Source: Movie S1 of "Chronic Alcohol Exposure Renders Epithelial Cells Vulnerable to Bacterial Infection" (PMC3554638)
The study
The authors give human Caco-2 intestinal epithelial cells fresh medium with 0.2% ethanol, or 0.2% water as control, once a day for about two months. They then grow confluent monolayers, leave them intact or scrape a linear wound with a plastic pipette tip, and film them with or without added bacteria.

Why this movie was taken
It is the wound condition without bacteria, the baseline for the infected wounds. Two panels are labelled "Uninfected": Control (water-treated) on the left, EtOH (ethanol-treated) on the right. The images are greyscale transmitted light (DIC according to the methods), with no fluorescent marker; the smooth vertical strip in each panel is the cell-free wound. One image every 15 min, played at 15 frames per second; the printed clock runs from 0 to 40 h. The caption gives 200× magnification, the methods 100× for wound assays; no scale bar.

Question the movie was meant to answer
How does the wounded area change over time in each panel, and does it differ between control and ethanol-treated monolayers?

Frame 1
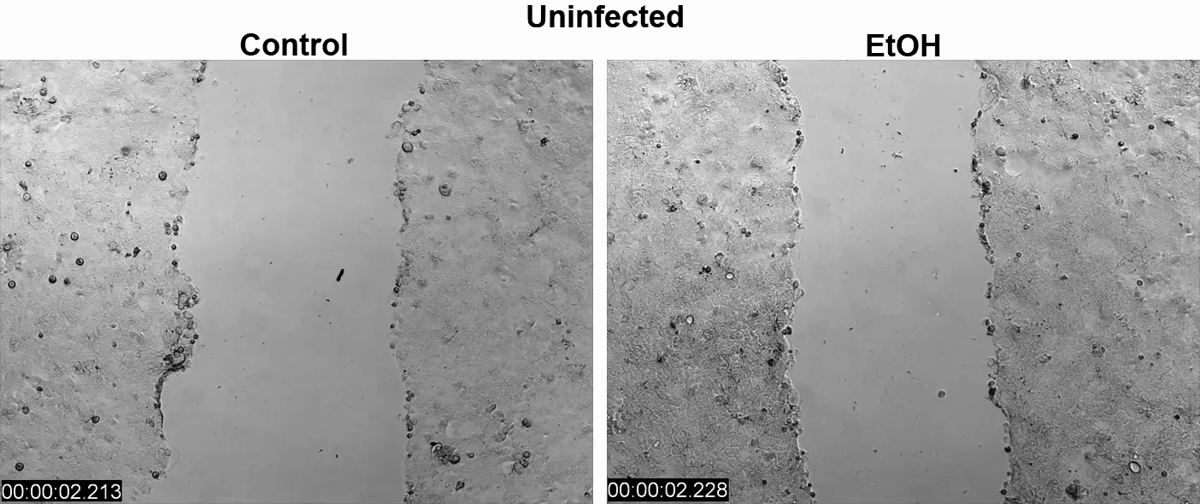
Each panel shows a confluent sheet of Caco-2 cells, a human colon carcinoma line that behaves like absorptive epithelium. Tight junctions seal neighbouring cells, E-cadherin junctions couple them mechanically to actin, and integrins hold them to the substrate. In gut epithelia, a gap is normally closed first by restitution: border cells lose contact on one side, flatten, extend Rac-driven lamellipodia and pull the attached sheet forward. Division contributes later, over many hours. The experiment asks whether two months of daily ethanol alters this repair when no bacteria are present. Ethanol could plausibly act on the cytoskeleton, junctions, adhesion or survival, but transmitted light reports only where the cells are.

Now, seconds into the clock, both sheets are freshly wounded and repair is not yet visible. The strip is bare apart from scattered debris, and the margins are ragged and lined with rounded cells, probably damaged or detached by the tip, with no broad lamellipodia resolved. Behind them the sheets look continuous in both panels; the round bodies on top are probably shed or dying cells, which cannot be confirmed without a viability marker. The ethanol wound starts somewhat narrower, so edge advance will be a fairer comparison than remaining gap.

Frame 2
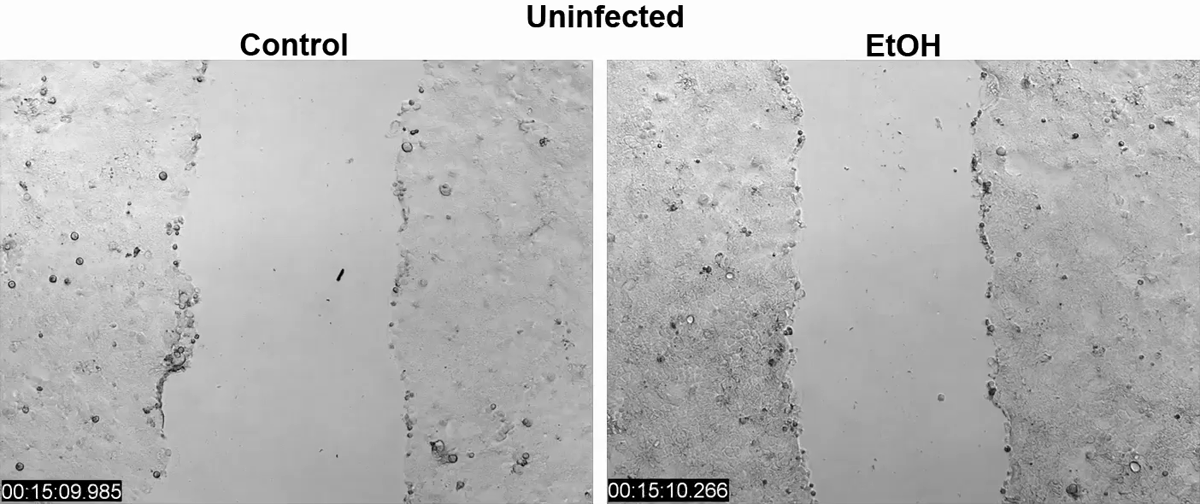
Neither sheet has begun to advance measurably after 15 minutes. In both panels the margins keep the same notches and bulges, and most of the same rounded cells still line them. This says little about when restitution starts: at the pace of slow epithelial crawling, border cells would move the edge by only a small fraction of a cell in this time. In other epithelia, calcium and ERK signals spread from a wound within minutes, while border cells rebuild actin and form new integrin adhesions. Such preparation would be invisible here.

The edges have not recoiled either, so any elastic retraction after scraping was probably over before filming began, leaving both sheets firmly anchored. The one local change is in a clump of rounded cells on the control sheet, just behind the wound edge, which has loosened and now shows a clearer, swollen outline. It may be blebbing or simply shifting, as loosely attached cells do. No ethanol effect can be judged yet.

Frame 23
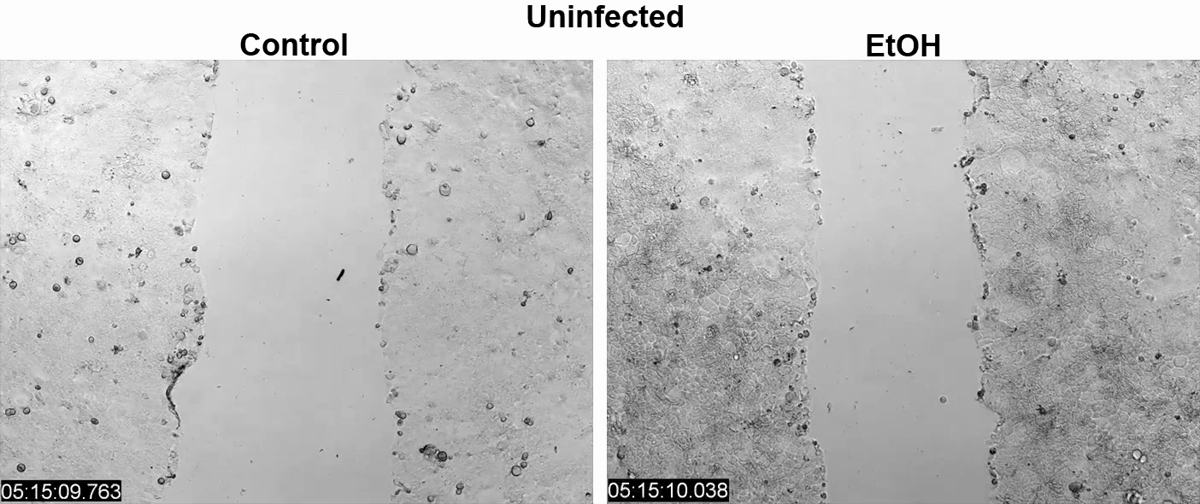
Both sheets have now begun restitution, and after five hours the control gap has lost roughly a tenth of its width and the ethanol gap roughly an eighth. The cells advance from both sides, while particles stuck to the bare substrate stay put, so this is real tissue movement. The edge creeps forward at a steady pace, without bursts, and no cells break away. That implies intact cell-cell adhesion, with border cells probably extending thin lamellipodia while followers flatten and crawl behind. Rac-driven protrusion cannot be seen directly at this magnification.

The margins keep much of their original shape, including the control sheet's lagging notch, where a dark strip of folded or damaged cells may be slowing advance. Many rounded cells still ride on or just behind the moving edge. Division could add cells, but it is unlikely to explain most of this early movement.

Cell outlines and darker patches stand out more in the ethanol sheet, perhaps from doming or focus drift. Its edges have advanced about as far as the control's, so much of the difference in fraction comes from its narrower start, and no clear ethanol effect on early migration is visible.

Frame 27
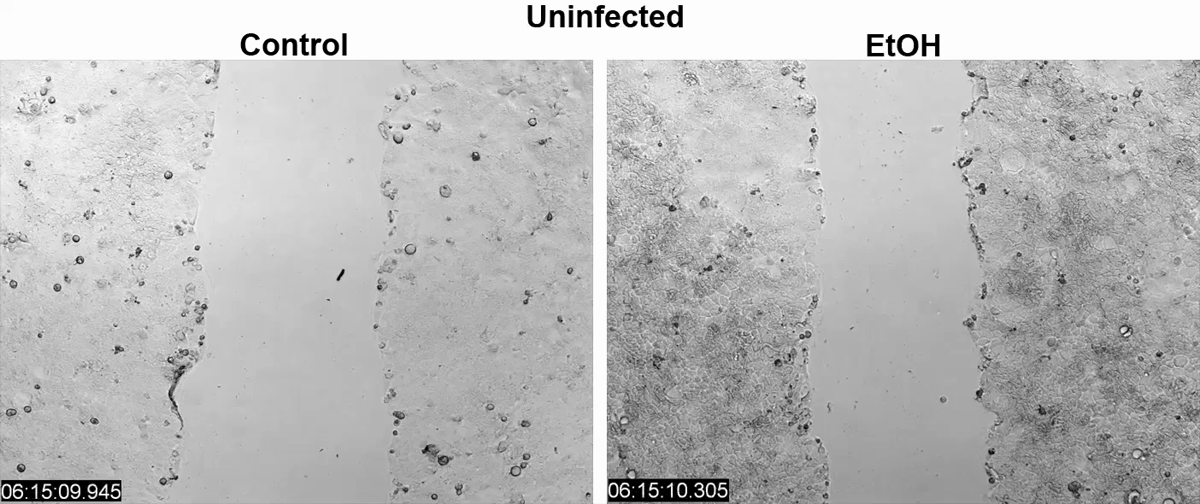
Both sheets keep closing by slow collective crawling, each edge gaining only a fraction of a cell width this hour and the gap losing roughly three percent of its width. That matches the earlier average pace, with no burst. Debris fixed to the bare substrate stays put while the margins move past their old positions. Border cells are probably cycling through protrusion, new integrin adhesion and actomyosin pulling, with junctions passing the load to followers. The control's folded notch still lags, and the ethanol sheet advances about as well as the control.

Far behind the ethanol sheet's right edge, a pinpoint bright spot swells within half an hour into a clear, dark-rimmed body with a partition across it. It opens inside the sheet rather than by a whole cell rounding up, so fluid filling a vacuole or small lumen is likelier than mitosis, though a swollen dying cell remains possible. Smooth round patches in that sheet gain crisper borders, possibly fluid pockets under or between cells, since Caco-2 sheets pump ions and water basally, though focus drift could contribute. On the control sheet, a faint granular spot darkens into a compact rounded body over about 45 minutes, probably a dying cell condensing in place or a shed cell settling.

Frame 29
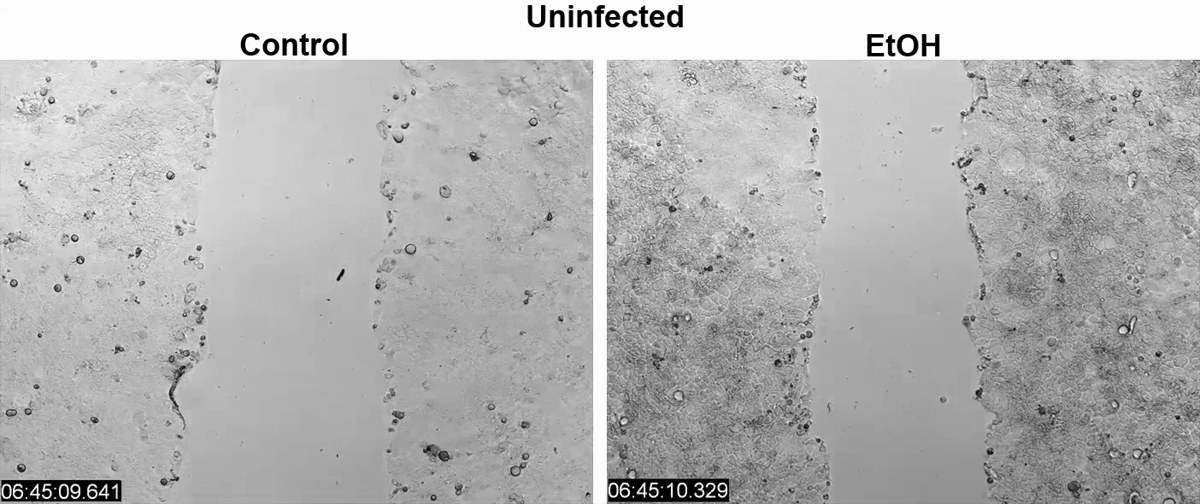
Both sheets keep crawling at the same slow pace, and half an hour adds so little to each margin that it barely exceeds the uncertainty in placing the edge. The contours persist, including the control's folded notch. Border cells therefore seem to remain coupled to their followers, with probable cycles of protrusion and re-adhesion producing only small net steps. Pale, thin cell margins lie ahead of some rounded bodies on the control edge, so spread living cells, not that debris, probably lead the advance.

The clearer change is within the ethanol sheet, well behind its right-hand edge. The partitioned clear body gains an elongated clear neighbour, another elongated body opens elsewhere in that sheet at a similar distance from the wound, and a few small ones appear between. Several such spaces opening within half an hour suggest that fluid is beginning to collect in vacuoles or small lumens there. Cells dividing fit poorly, since no rounded mother cell or pair of daughters is visible; swelling of dying cells is not excluded. Edge advance remains similar in both sheets.

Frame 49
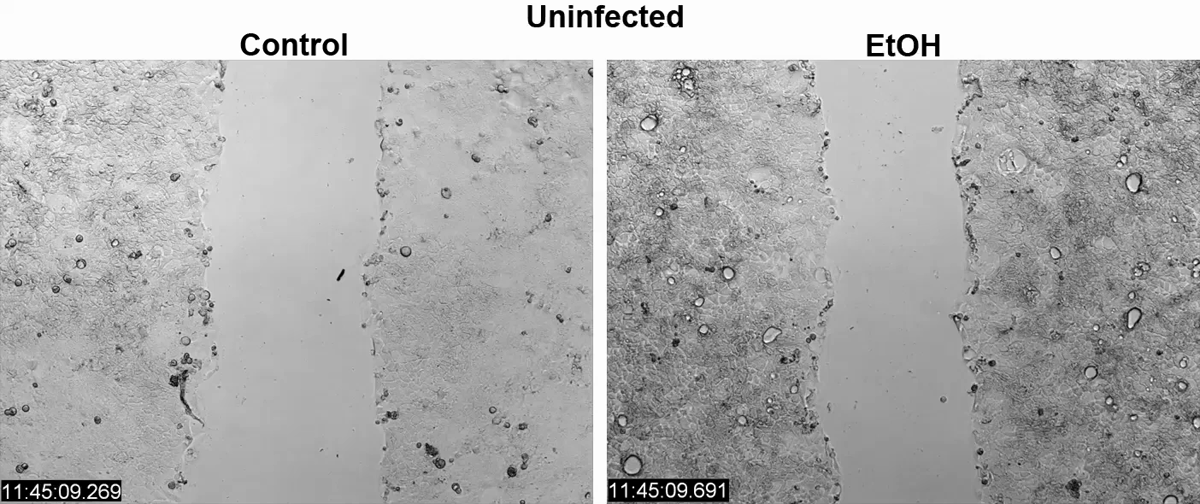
Both sheets keep closing by steady collective crawling. Over five hours each gap loses roughly another tenth to a seventh of its width, with no clear ethanol slowing. Thin, spread border cells now reach past the rounded debris on several margins. At the control's folded notch, the tail of the dark strip bends toward the gap as pale cell margin advances beside it, so the sheet is probably dragging this damaged material along.

The ethanol sheet changes more in its interior: smooth, bright, dark-rimmed bodies appear, enlarge and persist for hours, and near one spot several small ones give way to a single large one, perhaps by merging. The elongated bodies noted earlier also persist and swell, one into a large oval and the paired one into a single teardrop. Fluid-filled vacuoles or lumens, fed by ion and water transport, fit this better than swollen dying cells, which remain possible. The control shows few, if any, but one field cannot establish ethanol as the cause.

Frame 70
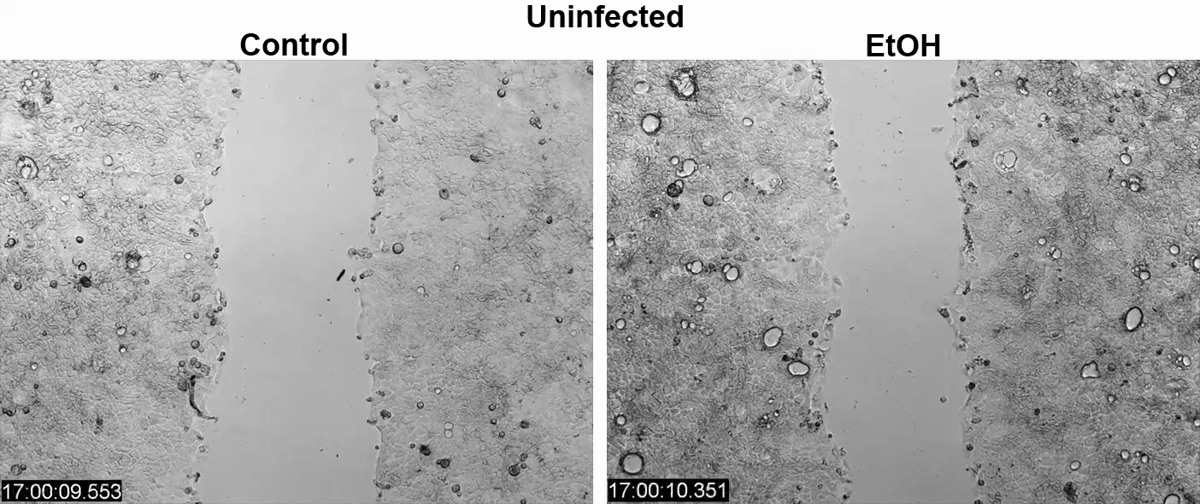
Both sheets keep closing by coherent crawling, and each gap loses roughly another tenth of its width. On average, both margins of each wound contribute about equally, so there is no ethanol lag. Advance is uneven along a margin instead: parts of the ethanol right edge lined with dark debris barely move, while pale cells elsewhere on it gain ground. On the opposite ethanol margin, flattened cells spread into a broad bulge, so border cells remain capable of vigorous local protrusion.

The control interior now also develops bright, dark-rimmed bodies, which weakens the earlier hint that they accompany ethanol only. In both sheets some shrink after appearing, and a large one behind the ethanol right edge gives way to small remnants. Filling and collapse suit fluid-filled vacuoles or lumens, though lysis of swollen cells is possible. Meanwhile, each left-hand sheet gains a dark, compact body; the control's condenses from an irregular clump over about two hours, probably a dying cell being extruded.

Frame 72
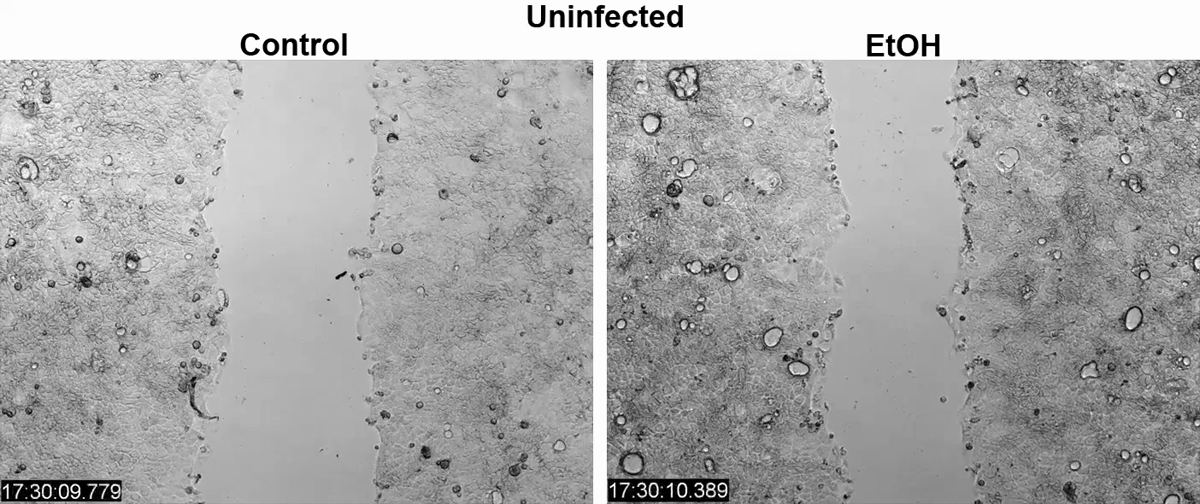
Both sheets are still in slow collective crawling, and half an hour moves no margin clearly beyond the uncertainty in placing it. The ethanol sheet's bulging left margin keeps its flattened cells, and neither condition pulls ahead.

The more visible changes concern bodies in and on the sheets. In the ethanol sheet, far behind the left edge, a dark-rimmed clump opens into several clear lobes over the half hour. Fluid probably fills adjoining vacuoles or small lumens there, though blebbing of a dying cell cluster could look similar. Most other large clear bodies hold their size, so filling appears local rather than a sheet-wide response.

On the control sheet, just behind the right edge, a cell-sized patch with a scalloped outline turns granular and then contracts into a dark rounded body within the half hour. The change happens in place, so this is probably a cell dying and being extruded rather than debris settling from the medium, though only a viability marker would confirm it. A dark rod in the gap beside that margin also pivots, perhaps nudged by thin border-cell protrusions or fluid movement.

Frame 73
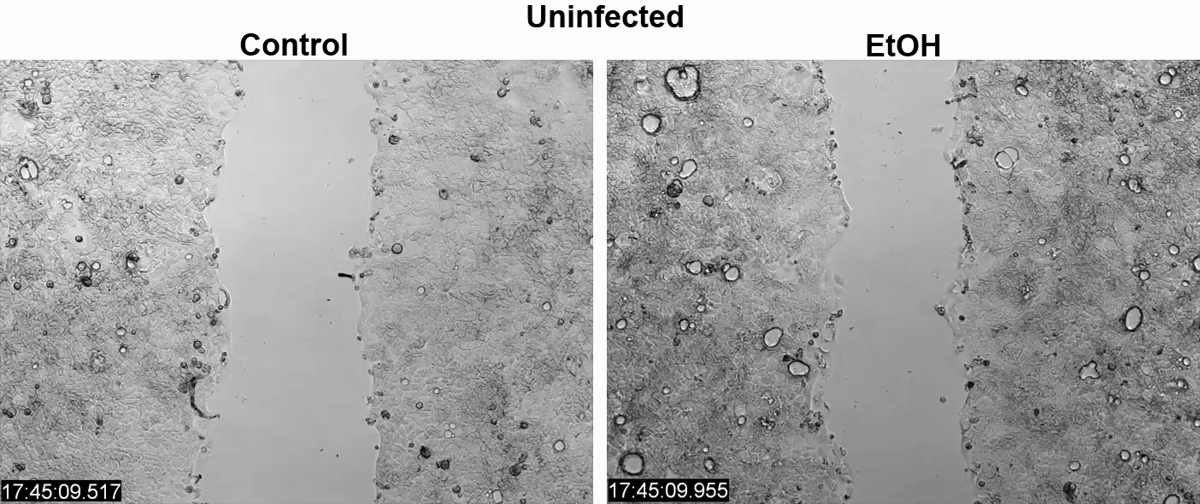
Both sheets remain in slow collective crawling, and 15 minutes carries neither gap measurably closer to closure. On the ethanol sheet's left bulge, one border cell shows a bright, straight margin ending in a pointed tip. This is probably a lamellipodium folding up or one pulled taut between adhesions; outlines become crisper throughout both panels at this moment, so its sudden appearance may not be real. On the control's right edge, the newly rounded dark cell shrinks further and small dark specks lie beside it, probably fragments of a dying cell. The rod next to that margin swings again until one end touches the sheet.

The clearest event is in the multilobed body far behind the ethanol left edge. Its internal partitions largely disappear, leaving one broad, notched clear space inside the same dark rim. Adjoining vacuoles or lumens have probably merged as the thin walls between them gave way, which strengthens the fluid-filled reading over blebbing. Behind the right ethanol edge, one clear body looks two-lobed while another is more deeply indented, perhaps losing fluid. These bodies change independently, so local filling and leakage seem likelier than a sheet-wide response.

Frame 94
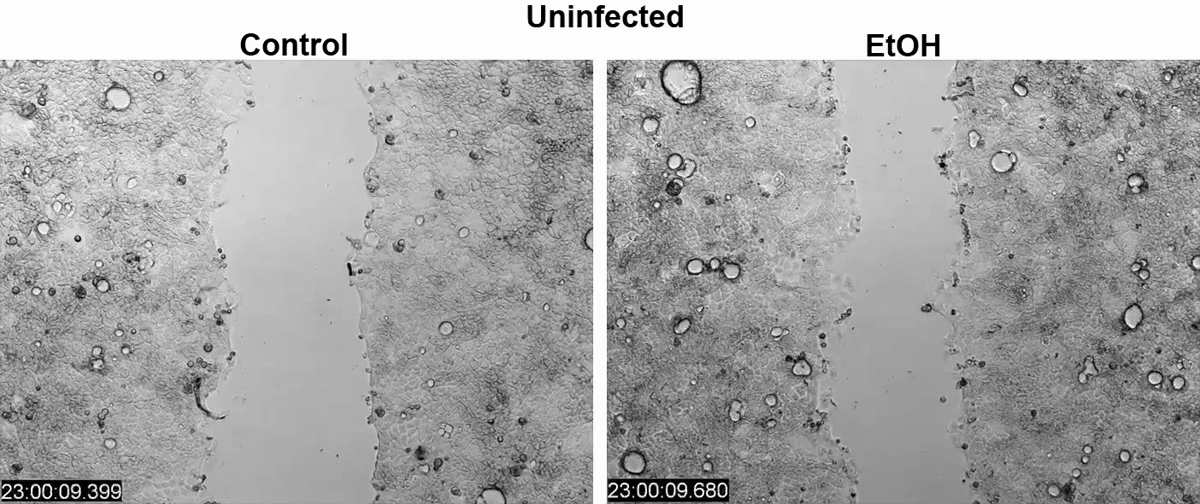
Both sheets are still closing by slow collective crawling, but their pace now differs. Over about five hours the control gap loses only about a sixteenth of its width, mostly from its left margin, while the ethanol gap loses about an eighth, with both margins contributing. Specks on the bare substrate stay put, so the difference is real movement. Either ethanol-treated border cells sustain protrusion better here or control cells in this field are held back; one field cannot decide. On the ethanol right edge, a narrow point of the sheet reaches farther into the gap with a dark rounded cell near its tip, probably pulled by a few protrusive border cells still joined to followers.

Large clear bodies now grow in the control interior too, so they are not peculiar to ethanol. In the ethanol sheet, the large notched body swells and rounds, with a curved partition left inside, while another behind the left edge shrinks over several hours. Filling by ion-driven water transport, merging and leakage fit best, probably in lumens or vacuoles, though their depth cannot be resolved.

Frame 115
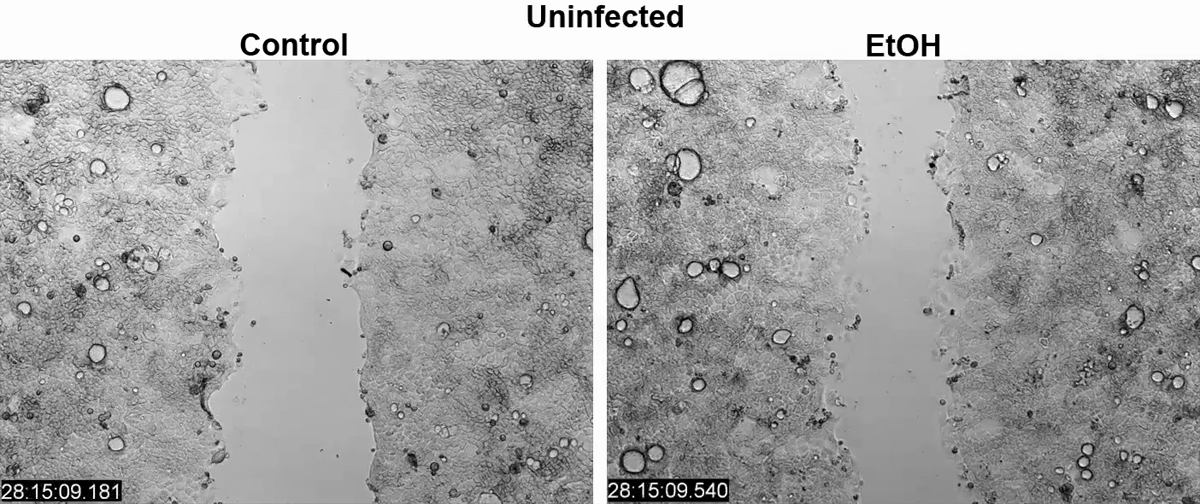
Both sheets are still closing by collective crawling, the ethanol sheet again somewhat faster: over five hours the control gap loses roughly a tenth of its width and the ethanol gap roughly a seventh. Advance is patchy along the margins. On the control's left side, cells above the folded notch push out into a lobe and others form a pointed corner farther along, while the stretch between hardly moves. Local traction probably differs among border cells that remain attached to their followers. At the notch, the dark strip's tail no longer hooks into the gap as the sheet spreads around it.

In the control interior, small clear bodies give way to one larger body within an hour, probably by merging. Another fills, becomes partitioned, rounds up again, then partly shrinks. Ethanol cells show the same mix: one body collapses early, another enlarges rapidly around 26 hours, and the smaller compartment inside the largest body expands. This repeated filling favours fluid-filled lumens or vacuoles over one-way swelling of dying cells. Behind the ethanol left edge, a broad, pale, rounded patch of sheet also becomes faintly outlined, perhaps the start of a dome.

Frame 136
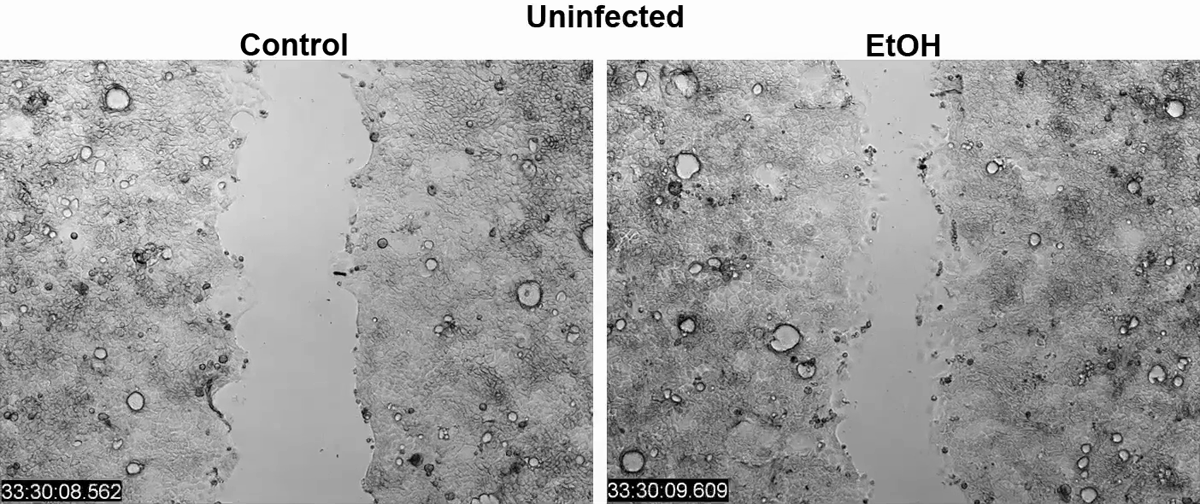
Both sheets are still closing by slow collective crawling, with the ethanol sheet now clearly the faster. Its gap loses roughly a fifth of its width in five hours, against less than a tenth for the control, and its margins together cover more ground, not just a larger share of a narrower gap. On its right edge, pale, flattened cells pass beyond the line of dark debris, so border cells there have probably built productive adhesions while staying joined to followers. On the control's left margin, the edge beside the pointed corner rounds into a smooth, inward-bowed arc, which suggests tension along it, perhaps from actomyosin.

In the ethanol interior, the largest partitioned body holds its size for over three hours, then crumples to a remnant in under two. A large oval body vanishes within the last 45 minutes, and part of a nearby cluster collapses too, while another body closer to the wound enlarges. Slow filling and rapid loss suggest that the walls of fluid-filled lumens or vacuoles rupture or leak. In the control's right-hand sheet, a large body appears within 45 minutes, so rapid filling continues there as well.

